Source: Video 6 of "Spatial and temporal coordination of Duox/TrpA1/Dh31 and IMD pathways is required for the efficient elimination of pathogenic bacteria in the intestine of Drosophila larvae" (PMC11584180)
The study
The authors feed Drosophila melanogaster larvae food mixed with fluorescent bacteria and film the intact, translucent larvae to follow the bacteria in the intestine. They compare bacterial species and host genotypes.

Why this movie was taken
It is part of the test of the host gene TrpA1, which encodes a calcium-permeable channel that responds to heat and to chemicals such as reactive oxygen species. One living third-instar larva, homozygous for the viable mutation TrpA1[1], was fed for 1 h on yeast mixed with GFP-producing Erwinia carotovora carotovora 15 (Ecc, an opportunistic Gram-negative bacterium). It was then moved to a glass slide in a wet chamber without food. Green: GFP of the bacteria. Single panel, macroscope, one image every 5 min for about 10 h; red clock at top left (last usable frame 09:55:00). Many file frames are repeats. No scale bar is visible, and neither the caption nor a label says which end of the larva is anterior.

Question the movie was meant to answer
In a larva lacking normal TrpA1, where is the bacterial fluorescence, and what happens to it and to the larva over time?

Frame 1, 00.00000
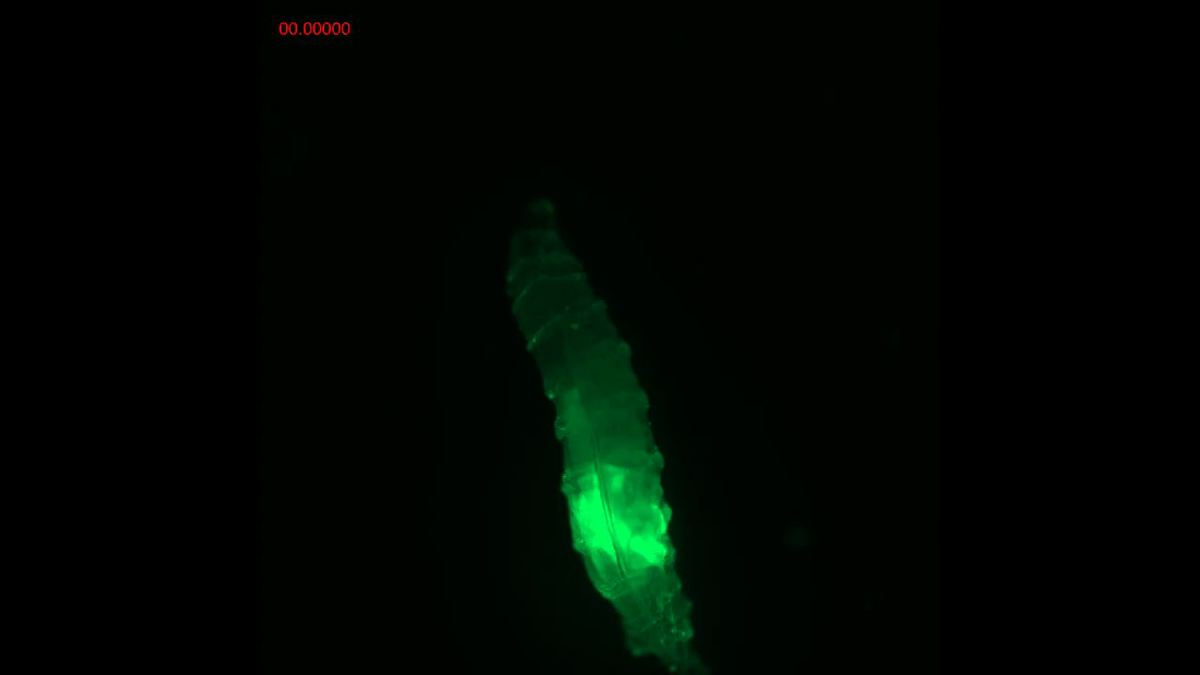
The system is a feeding-stage Drosophila larva and the bacteria it has swallowed. Food passes from the foregut through the long, coiled midgut to the hindgut, driven by visceral muscle. The gut epithelium answers bacteria with reactive oxygen species and antimicrobial peptides, while its enteroendocrine cells release peptides that alter muscle contraction. In other work on adult fly guts, TrpA1 in these cells links oxidants to contraction and expulsion of bacteria (PMC6138423, PMC4699737). This larva tests whether normal TrpA1 influences where Ecc is held, how long it persists and whether the host survives. Without food on the slide, no new bacterial meal should arrive, so any later change should come from transport, growth, killing or loss of GFP.

After the 1 h meal, the larva already carries a large Ecc load, concentrated in a few adjoining segments beyond the middle of the body. Several uneven bright masses fit bacteria within folded gut loops rather than spread through the body cavity, and a paired dark line crossing them is probably a tracheal trunk lying above. A fainter, broad patch extends from the load toward the tapered end along one flank; the rest of the body is dim, probably from scattered light and autofluorescence.

The end farther from the load tapers like a head. The other end carries small lobes and a narrow terminal projection, as the spiracle-bearing tail would, so the load is probably posterior. That projection nearly reaches the edge of the field, so expelled bacteria could leave the view. One frame cannot establish movement, survival or bacterial viability.

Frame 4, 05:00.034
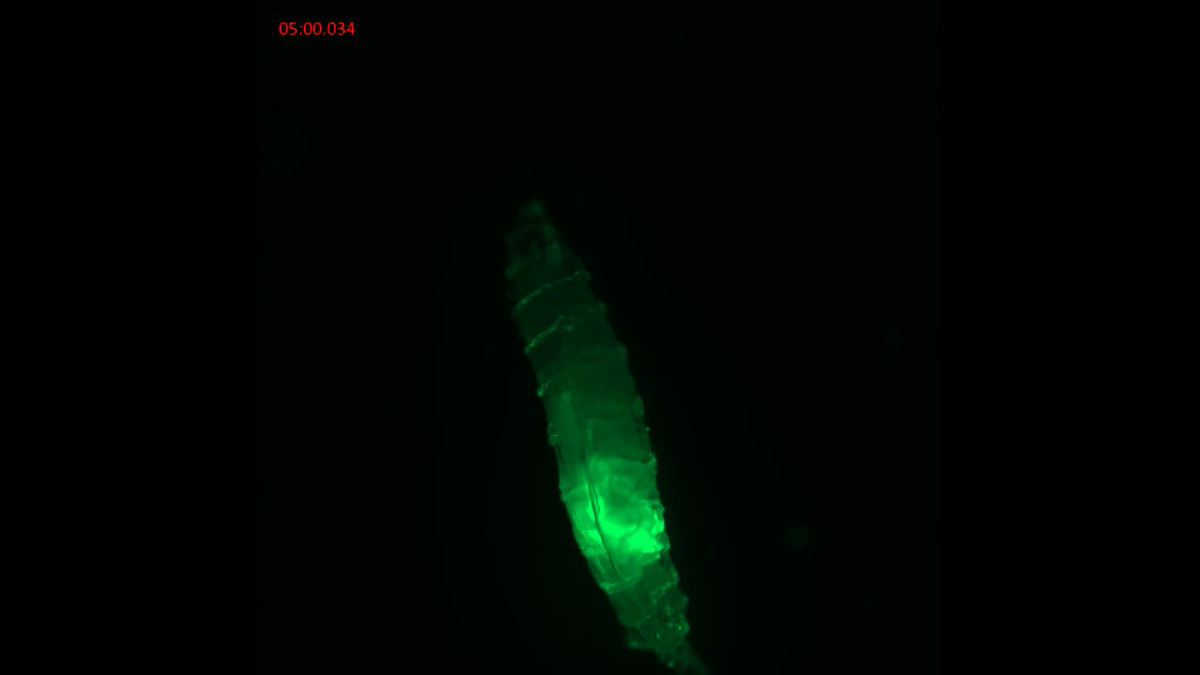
Within these five minutes (the clock reads 5 min, not 5 h), the larva and its gut are still moving, but the Ecc load stays in the same few segments. Body-wall muscles are evidently active, because the segment folds have shifted and the trunk has changed its bend.

Inside, the broad mass on one side of the tracheal trunk has shrunk to smaller patches, while the mass on the other side stays bright and curved; darker-edged bands now show between them. This fits gut loops sliding, turning or squeezing their contents, probably through visceral contractions and pressure from body movement. Some bacteria may have moved between loops, but a loop turning deeper would look the same. The larva's total visible fluorescence has also fallen by about 13%, so this is not only an exchange between patches. Sinking loops could hide that much, and killing or GFP loss need not be invoked for so patchy and quick a change; no expelled bacteria are visible.

So impaired TrpA1 has not abolished all movement here, though motion is not the same as net transport. A dark structure now faintly visible in the tapered end could be the mouthparts, further favouring a posterior load.

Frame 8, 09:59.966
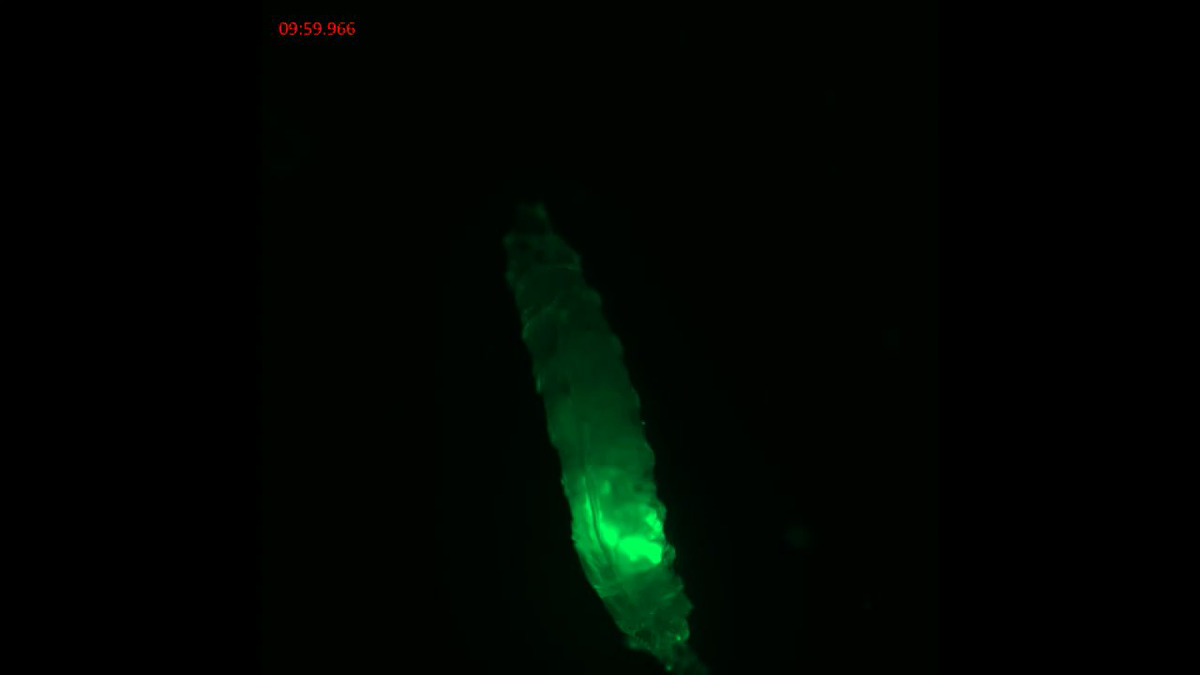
By ten minutes the gut has again rearranged its contents without moving the load out of its segments. Ecc fluorescence that was spread through blurred, coiled outlines is now gathered into a compact, sharp-edged mass beside the tracheal trunk, with smaller separate patches along the flank and a faint isolated one toward the tapered end. Across the trunk, the broad patch has thinned into lengthwise streaks.

Visceral contraction probably squeezed bacteria into one loop, or that loop rose toward the cuticle, where it looks sharper and brighter. Five minutes is too short for growth to build such a mass. The faint patch that first extended from the load toward the tapered end has faded, and fluorescence there is about 20% lower than at the start. Bacteria there may have joined the load, or their loop may have turned deeper. Total visible fluorescence is about 17% below the start, although saturation in the mass prevents a full reading of the load.

The larva remains active: its segment folds and body outline have changed again. Still, no bacterial plume is visible outside the body, so motility here has produced rearrangement without visible expulsion. The possible mouthparts are now indistinct.

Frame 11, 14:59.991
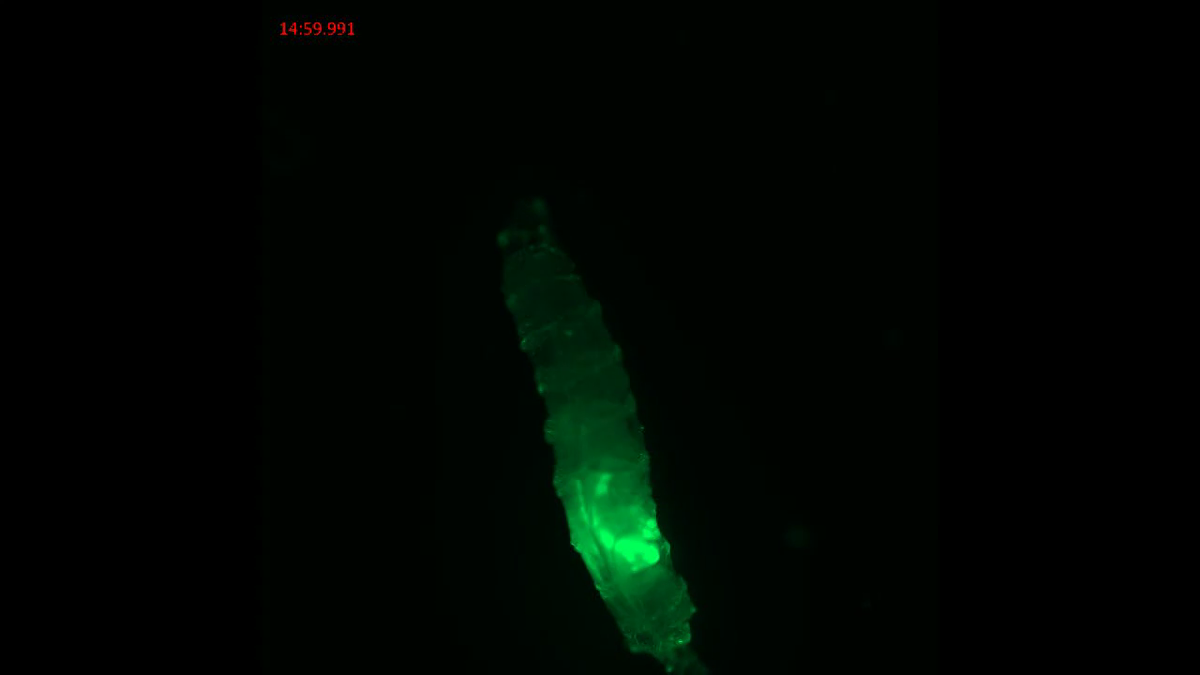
The gut now largely holds its arrangement, the first interval in which the same Ecc-filled pieces can be matched with some confidence. The compact mass, the streak beside the tracheal trunk and the small patches along the flank keep their relative positions, so the loops probably slid or squeezed less than in the previous two intervals, although sampling every 5 min would miss contractions that reversed.

Two local changes remain. The compact mass is rounder and notched, while the faint isolated patch nearer the tapered end has become brighter and longer. A contraction may have pushed bacteria into that loop, or it may have risen toward the cuticle.

Body-wall muscles are still active: segment folds and outline have shifted while the load barely moved, as expected if the body wall slides around a loosely suspended gut. No expelled bacteria are visible.

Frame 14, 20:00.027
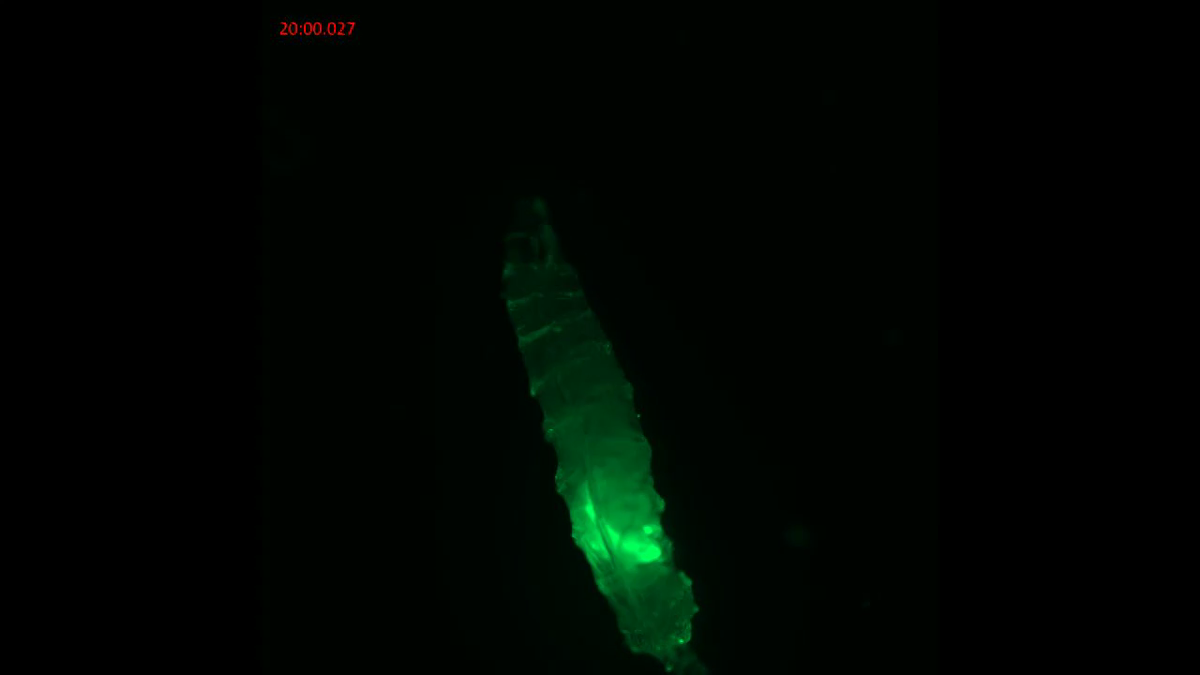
The gut is rearranging again, so the relative quiet of the last interval was brief, but the Ecc load is still held in the same few segments. The isolated patch nearer the tapered end, which had just brightened, is gone as a distinct object, leaving diffuse fluorescence there. Its loop probably turned deeper, where tissue scatters the light, or was squeezed empty. Either way, its earlier brightening did not begin steady transport. The compact mass has dimmed and blurred over much of its area, while fluorescence just across the tracheal trunk has strengthened. Opposite changes so close together fit shifting loops or contents better than killing, although transfer between them cannot be traced.

Body-wall muscles are probably contracting in place: folds and outline change while both ends stay put. Lengthwise structures now show inside the tapered end and could be mouthparts, again only modestly favouring a posterior load. No expelled bacteria are visible, so continued movement has still not produced visible clearance.

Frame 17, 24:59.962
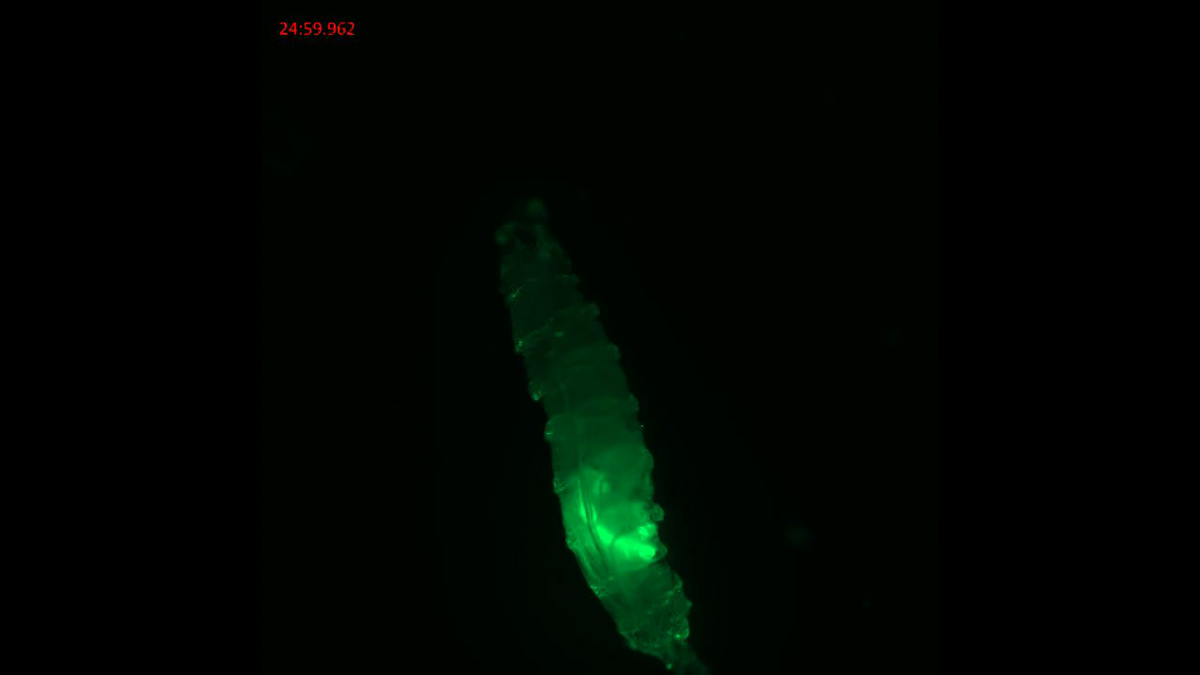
The gut loops have shifted again without moving the Ecc load out of its segments. A faint hooked outline now shows beside the tracheal trunk, on the side of the load toward the tapered end, where fluorescence was diffuse five minutes ago. A bacteria-containing loop probably rose toward the cuticle or was refilled. It could be the loop that vanished in the last interval, but its shape and position are not close enough to identify it.

The main mass keeps its place near the flank but is now a longer oblique band, with a dark curved line separating it from the patch beside the trunk. That line may be a fold between neighbouring loops. Across the trunk, the streaks have dimmed, so the gain there in the last interval was temporary.

Body-wall muscles remain active, bending the trunk and deepening the segment folds. No expelled bacteria are visible. Yet not every change has reversed: after 25 min the larva's total visible fluorescence is about 23% below the start. Loops lying deeper, some killing or GFP loss, or passage out of view could explain this, so a modest loss of bacteria cannot be excluded.

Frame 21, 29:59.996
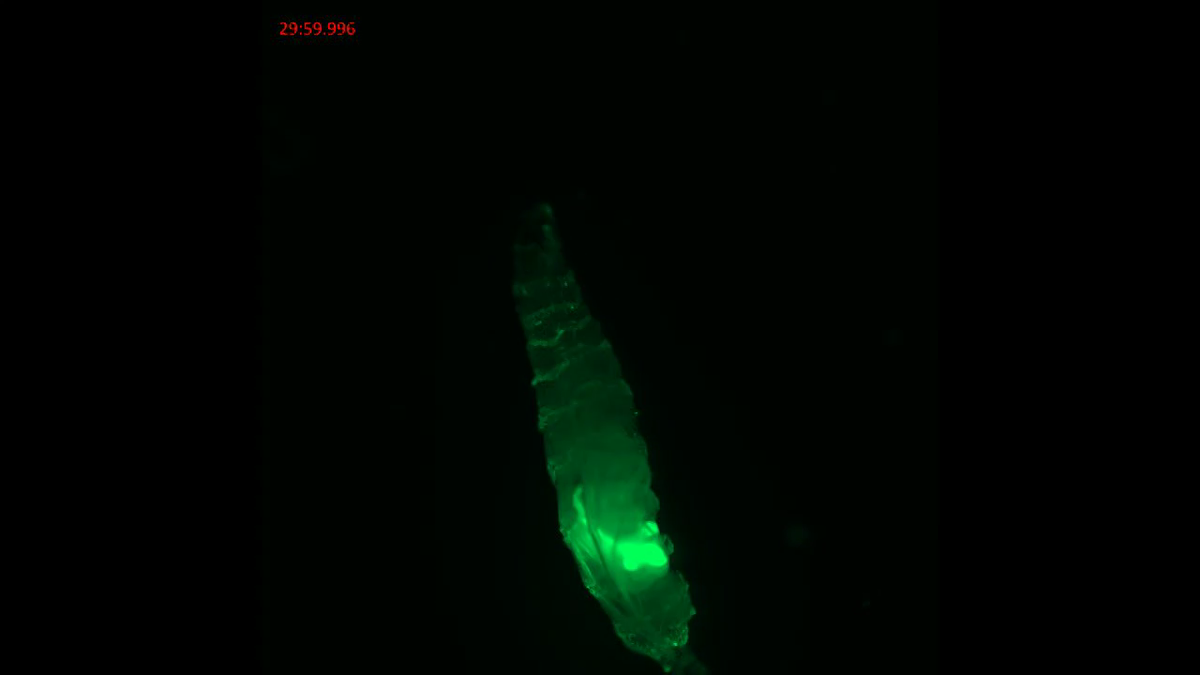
The gut has gathered its visible Ecc load back into a compact, notched mass near the flank, much like the one at 10 to 15 min, so this part of the gut probably alternates between a concentrated and a spread state. A contraction may have squeezed bacteria together, or the loop may have risen toward the cuticle. Five minutes is too short for growth to explain it, and saturation again hides the total load.

The hooked outline nearer the tapered end has blurred away, while a bent, narrow streak has sharpened across the tracheal trunk, as expected if neighbouring loops rise and sink or exchange contents. The dark line beside the main mass persists, supporting a fold between loops.

Body-wall muscles have drawn several folds closer together in the tapered half, yet the load stays in the same segments. The larva is still active, and no expelled bacteria are visible.

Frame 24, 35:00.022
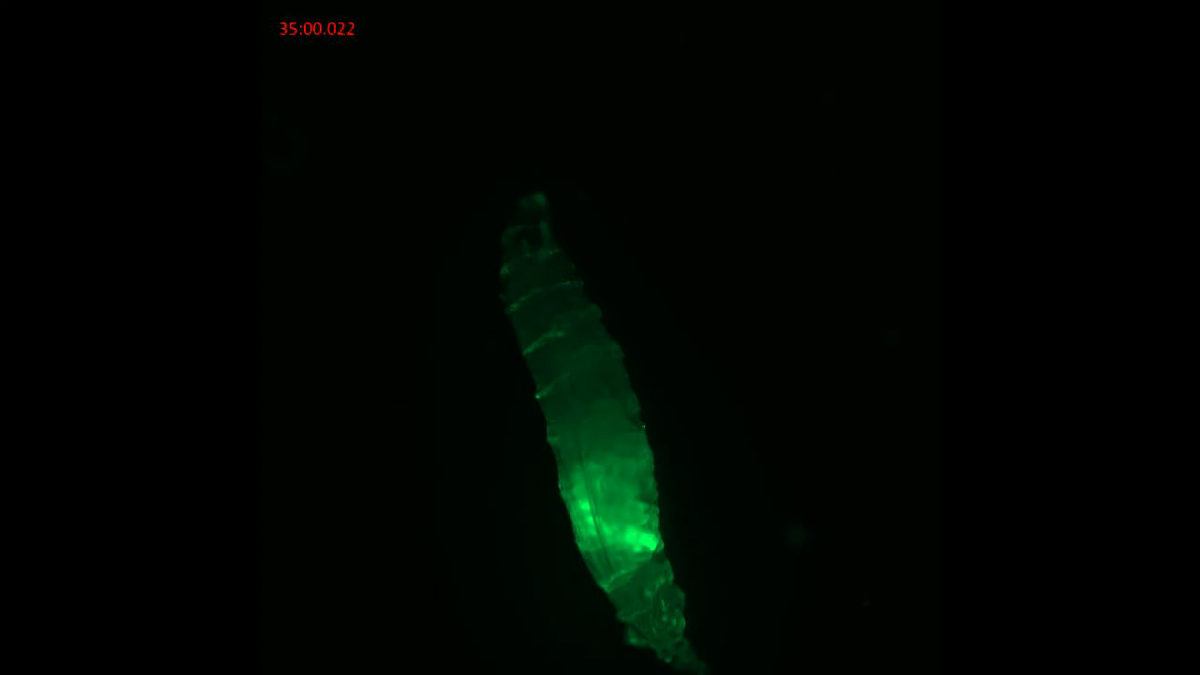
The gut has swung back from the concentrated to the spread state, and the whole Ecc load has slid toward the tapered end. Its edge lies about 4% of a body length farther that way, while a spot on the nearby flank cuticle has moved about 3% in the opposite direction. The gut has therefore slid inside the body wall by more than half a segment. The far end is crumpled and a sharp fold lies just beyond the load, so body-wall muscles have probably shortened that end and displaced gut and hemolymph toward the tapered end, where folds are now widely spaced and the tip has advanced.

The contents changed too. The compact mass near the flank has shrunk to a smaller, dimmer patch. Across the tracheal trunk, the narrow streak has given way to a row of bright patches, and hazy, loop-like fluorescence reaches farther toward the tapered end. Visceral muscle probably relaxed or squeezed bacteria into neighbouring loops, or the full loop sank and others rose. Loss at one spot beside gain at others argues against killing as the main cause. The dark line beside the mass is no longer distinct. No expelled bacteria are visible.

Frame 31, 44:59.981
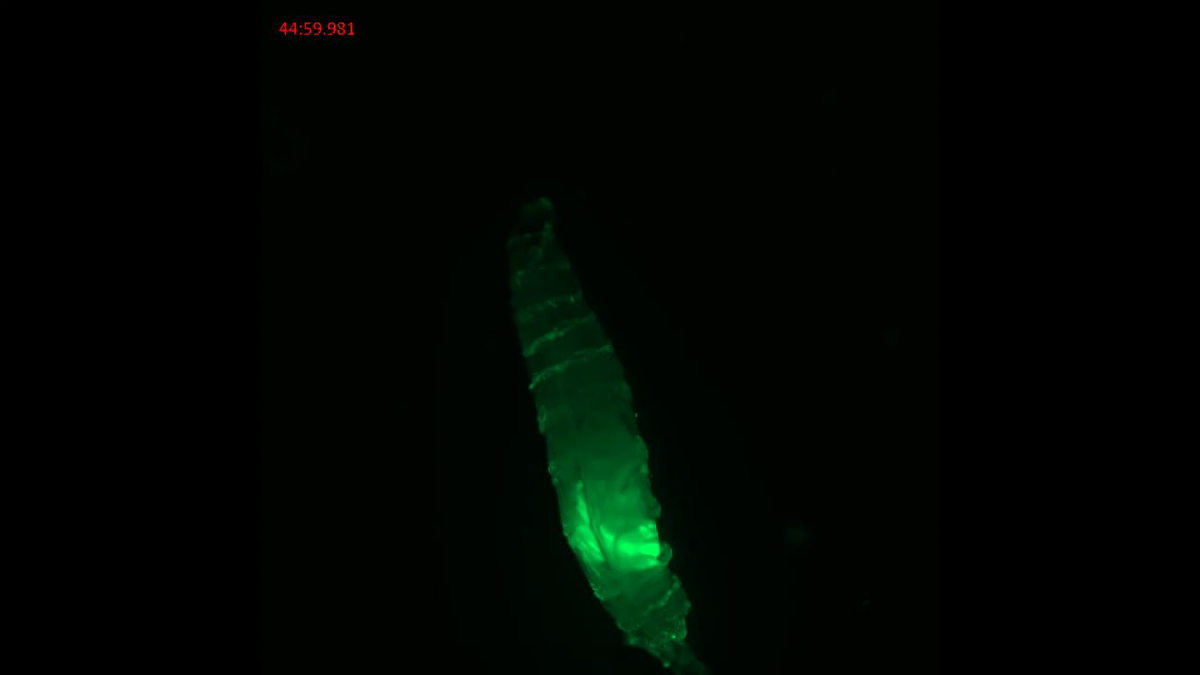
The gut kept its spread, forward-shifted arrangement for about five minutes, then slid back and gathered its visible Ecc load again. At 40 min the larva's posture and the bright patches had barely changed. By 45 min the load lies about 4% of a body length nearer the tail-like end, close to where it was at 30 min. The mass near the flank is broader and brighter, the patches across the tracheal trunk have merged into long streaks, and the haze toward the tapered end has faded.

Body-wall muscles changed in the same five minutes: folds crowd together in the tapered half, while the sharp fold beyond the load has eased. At 30 min gathering also came with crowded folds there, and at 35 min spreading came with the slide. Body-wall contraction, pressing on hemolymph and gut, therefore probably drives part of this alternation, which need not reflect visceral muscle alone.

A dark curved line again borders the flank mass, so it may be a recurring boundary between loops. The rounded bulge at the flank is dim, so it is probably body wall rather than expelled bacteria. Expulsion is still not visible.

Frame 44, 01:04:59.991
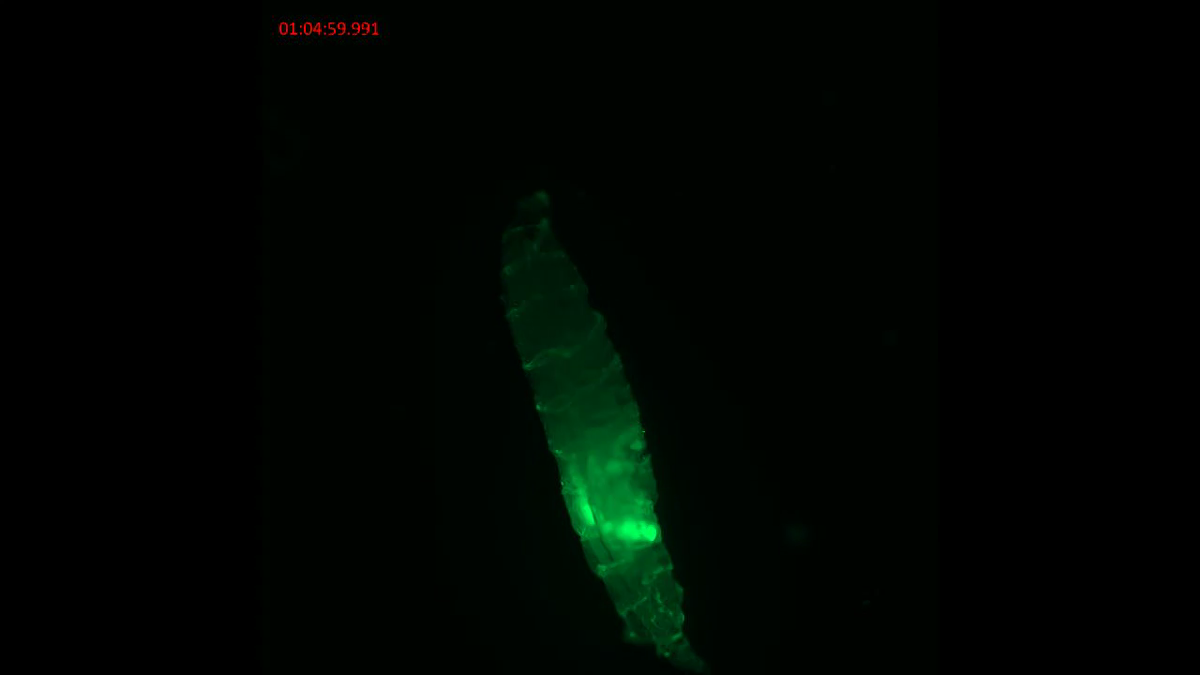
The gut held its gathered arrangement for about fifteen minutes, the longest steady stretch so far, then slid toward the tapered end again as the larva changed posture. Until 60 min, the Ecc mass near the flank and the streak across the tracheal trunk changed only in detail, while faint, rounded patches emerged toward the tapered end. Those patches preceded the stretch, so visceral contraction or loops rising toward the cuticle probably contributed.

By 65 min, the far end is crumpled, the folds of the tapered half are spaced out and the load lies about 4% of a body length farther toward the tapered end, much as at 35 min. Tissue just beyond the load is darker because the gut has drawn away from it. The flank mass is a smaller, compact band and the streak is shorter. A slide in the same posture for a second time supports body-wall contraction pushing the gut along the body cavity.

The flank bulge flattened with the stretch, fitting a body-wall fold. No expelled bacteria are visible, and the load is still bright. It is nevertheless reduced: total visible fluorescence is about 30% below the start and the bright area about a quarter of its first size, through loops lying deeper, some killing or GFP loss, or unseen passage.

